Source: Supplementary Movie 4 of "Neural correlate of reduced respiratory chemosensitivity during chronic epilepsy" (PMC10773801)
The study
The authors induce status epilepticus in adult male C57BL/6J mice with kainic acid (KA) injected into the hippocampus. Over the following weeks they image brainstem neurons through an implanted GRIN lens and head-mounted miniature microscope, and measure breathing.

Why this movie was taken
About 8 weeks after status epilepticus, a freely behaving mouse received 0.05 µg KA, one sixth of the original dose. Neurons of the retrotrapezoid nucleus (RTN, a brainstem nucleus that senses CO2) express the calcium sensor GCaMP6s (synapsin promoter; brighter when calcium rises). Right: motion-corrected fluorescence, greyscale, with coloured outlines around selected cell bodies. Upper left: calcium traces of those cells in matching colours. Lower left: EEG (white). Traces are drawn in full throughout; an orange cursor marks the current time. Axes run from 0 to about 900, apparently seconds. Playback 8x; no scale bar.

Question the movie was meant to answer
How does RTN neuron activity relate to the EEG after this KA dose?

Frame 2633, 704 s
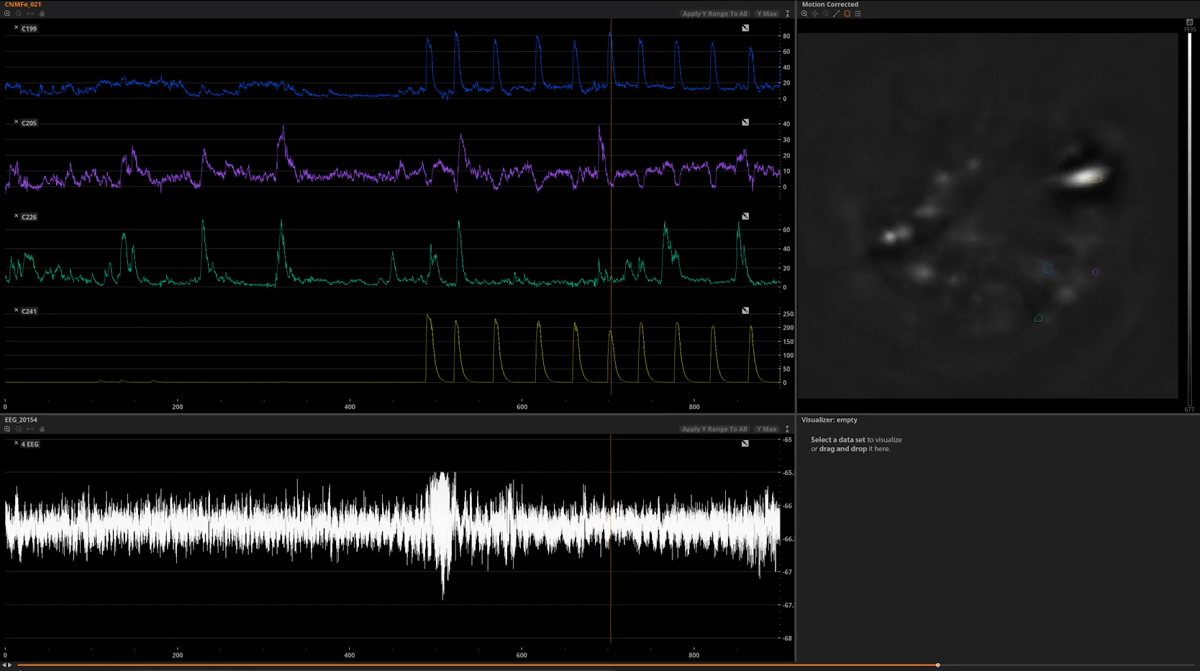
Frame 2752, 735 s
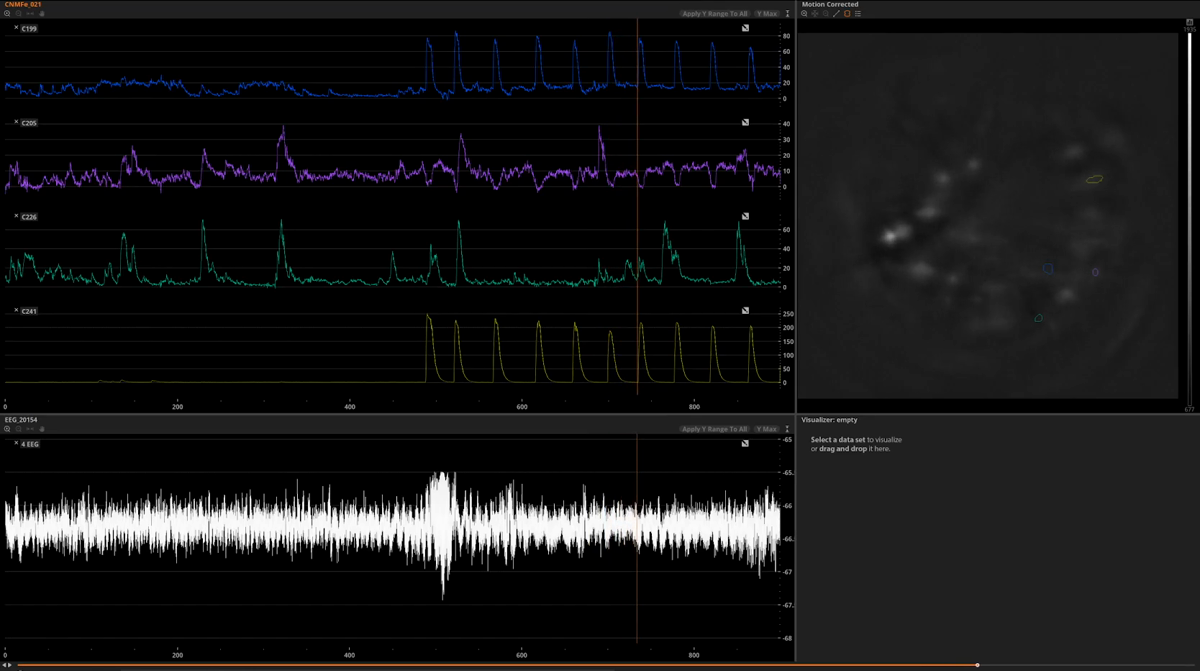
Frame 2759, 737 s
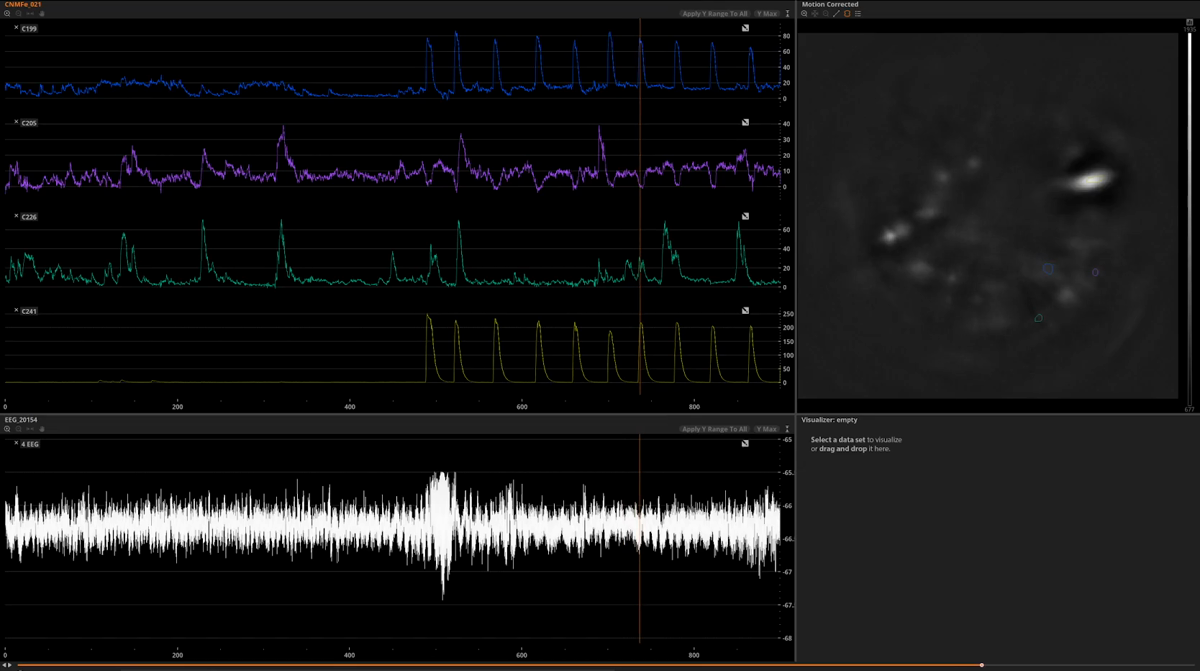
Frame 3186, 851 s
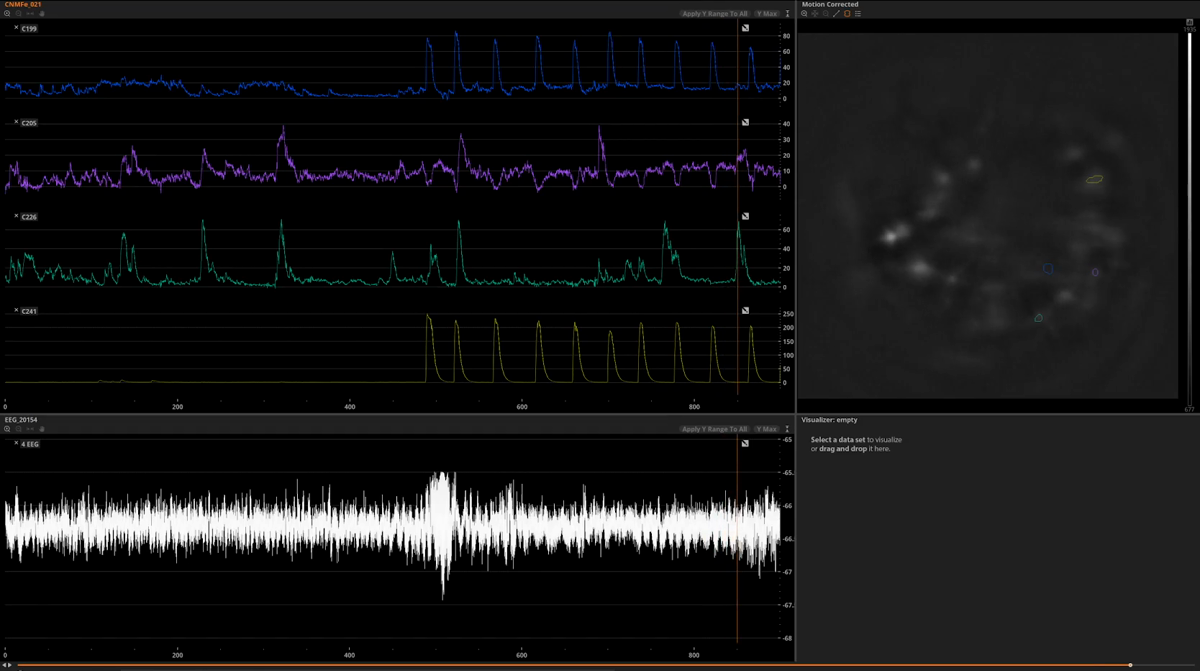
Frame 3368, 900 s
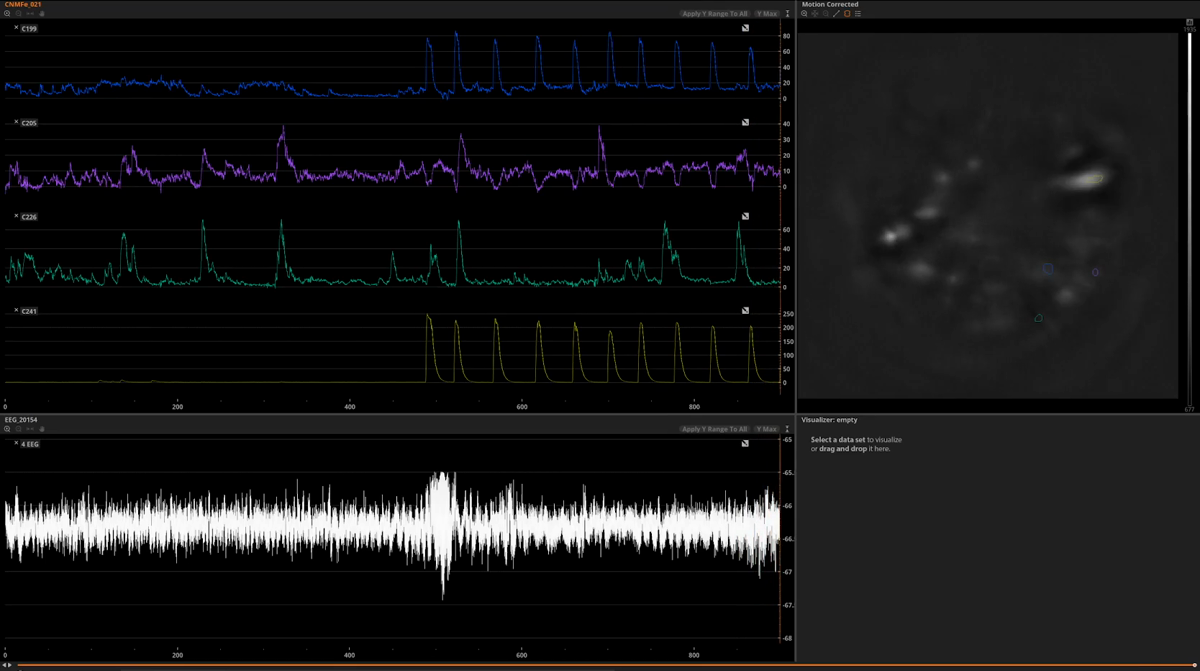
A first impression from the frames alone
Late C226 transients lead C241 by about 12–14 s and share its variable intervals, skipping one cycle. Frames (times read in the notes): C226 transients near 688, 722, 765 and 851 s are followed by C241 ignitions near 702, 736, 777 and 864 s. C226 intervals are about 34, 43 and 86 s. The matching C241 intervals are about 34, 41 and 87 s, so even the unusually short cycle is mirrored. No C226 transient precedes the 819 s discharge. In the first two discharges C226 instead follows C241, near 493 and 526 s. Inference: the two cells may read one slow state variable at different phases, with C226 reaching threshold on most late cycles. That weakens the notes' view that the C226 group runs independently of C241. Four events are few, and event selection could inflate the match.

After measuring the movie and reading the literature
A brainstem neuron's early warning is not established
In one epileptic mouse, 4 of the 11 flickers of one brainstem neuron after the seizure began came 10 to 16 seconds before flashes of another, but the rest did not, so a fixed lead is not shown and only a loose late timing preference remains possible.

The claim is that late calcium transients in one RTN neuron (C226) run 12-14 s ahead of another's large discharges (C241), with shared intervals, so both may follow one slow variable. Deciding this needs other animals, a longer record and breathing; none is available here. The other three movies hold no comparable pair (0 of 3).

What is seen: four C226 transients precede C241 by 10.4, 16.3, 13.9 and 13.9 s, and raw fluorescence shows them too. The 85.9 s interval appears in both cells; the short interval is 30.2 s in C226 and 36.0 s in C241. The reversed order at the first two discharges and the skip near 819 s are confirmed.

What narrows it: these are 4 of 11 C226 events after 480 s. The others include a transient at 732 s, as large as two of the chosen ones, only 1.2 s before C241. Discharges near 567, 660 and 898 s also lack a precursor, so the lead holds for 4 of 9 late discharges (5 with a tiny blip). A fixed 12-14 s lead is therefore not supported. Over all events after 480 s, phase (p 0.10-0.90) and best-lag tests against shifted trains (p 0.34-0.77) find nothing. C241 is nearly regular (CV 0.12), which makes matches easy: 21% of random sets allow such a selection.

What speaks for it: all 9 C226 events after 540 s, in about five clusters, lie in the second half of C241's cycle. Uniform placement gives p 0.02-0.11 and interval shuffling 0.004-0.12, but circular shifting, which preserves clustering, gives 0.12-0.42. Cross-correlation peaks at 12.8 s, and size-weighted lag tests reach p 0.011-0.019 in late windows, yet 0.099 over the whole period; removing either large event gives 0.24-0.37. The late windows were chosen after seeing the data. A loose bias is not excluded (I give it 0.2).

The chosen events also differ in kind. The 851 s transient belongs to a multi-cell ensemble seen at 138, 229, 320 and 449 s, before C241's first discharge, and at 546 s without C226. The other three resemble that 851 s map little (r 0.06-0.10), although 766 s partly resembles 320 s (r 0.53). The 688 s transient is weak in the pixels. Crosstalk and rigid motion are unlikely. Cause is untested.

Figure 2C plots what look like the same traces; passages read never compare their timing. Supplementary Figure 3 could not be opened. The nearest opened paper, PMC9643001, describes sporadic RTN cells, an ordinary account of C226.

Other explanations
1. Weak or late-emerging coupling to a shared slow state, as a loose phase bias (about 20%). For: phase bias after 540 s; both large events lead by 13.9 s. Against: leads spread 1.2-24.4 s; discharges without precursor; bias vanishes over the whole post-480 s record; circular-shift p never below 0.05. Simulated power for 4 of 7 locked events was 0.63, so not excluded. A tight lead on every cycle is excluded (simulated power 1.0).
2. C226 directly triggers C241 (about 1%). Against: first two discharges begin before C226; 4-5 of 9 late discharges have no precursor.
3. Movement, behaviour or breathing acting on both (about 10%). Untested: no breathing or behaviour shown. Rigid shift negligible at the four events, but the 688 s map shows field-wide mixed change with weak C226 signal, below 2 null SD (4.6 versus SD 3.2).
4. Crosstalk or demixing error (about 4%). Against: C241-locked map dark at C226; post-480 s raw correlation 0.08.

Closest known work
Nearest: PMC9643001 (opened): same group, RTN mini-microscope imaging. Same: spontaneous sporadic cells, and fast and slow calcium signals when kainic acid seizures reach the RTN. Differs: passages read give no lead between two cells.
PMC10773801 (source, opened): same recording plotted; no lag analysis in passages read.
PMC4770289 (opened): kainic acid mice, hippocampal CA1 flashes at 0.2-0.8 Hz and waves; different region, faster, field-wide.
PMC5648524 (abstract only): rhythmic calcium in parafacial/RTN astrocytes; different cells, no epilepsy.
Left as new: only the untested possibility of a loose phase bias in this one pair. Five searches found no such pair.

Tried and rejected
Six prominence thresholds; raw ROI traces; Rayleigh test; circular shift, interval shuffle and uniform surrogates on lag and on phase; cross-correlation (positive control: C199 versus C241 gave near-zero lag, z 5.4); amplitude weighting with leave-one-out and simulated power; event maps; rigid shift. The first extraction stopped near 845 s and was redone. Rejected: reading the cross-correlation's fraction of shifts (0.00-0.01) as a p value, since the lead came from the same data. Corrected from the first draft: phase was then tested only over the full post-480 s period; the late-only test favours the finding and raised its probability. The two-event chance of 5.4% also goes against coincidence.

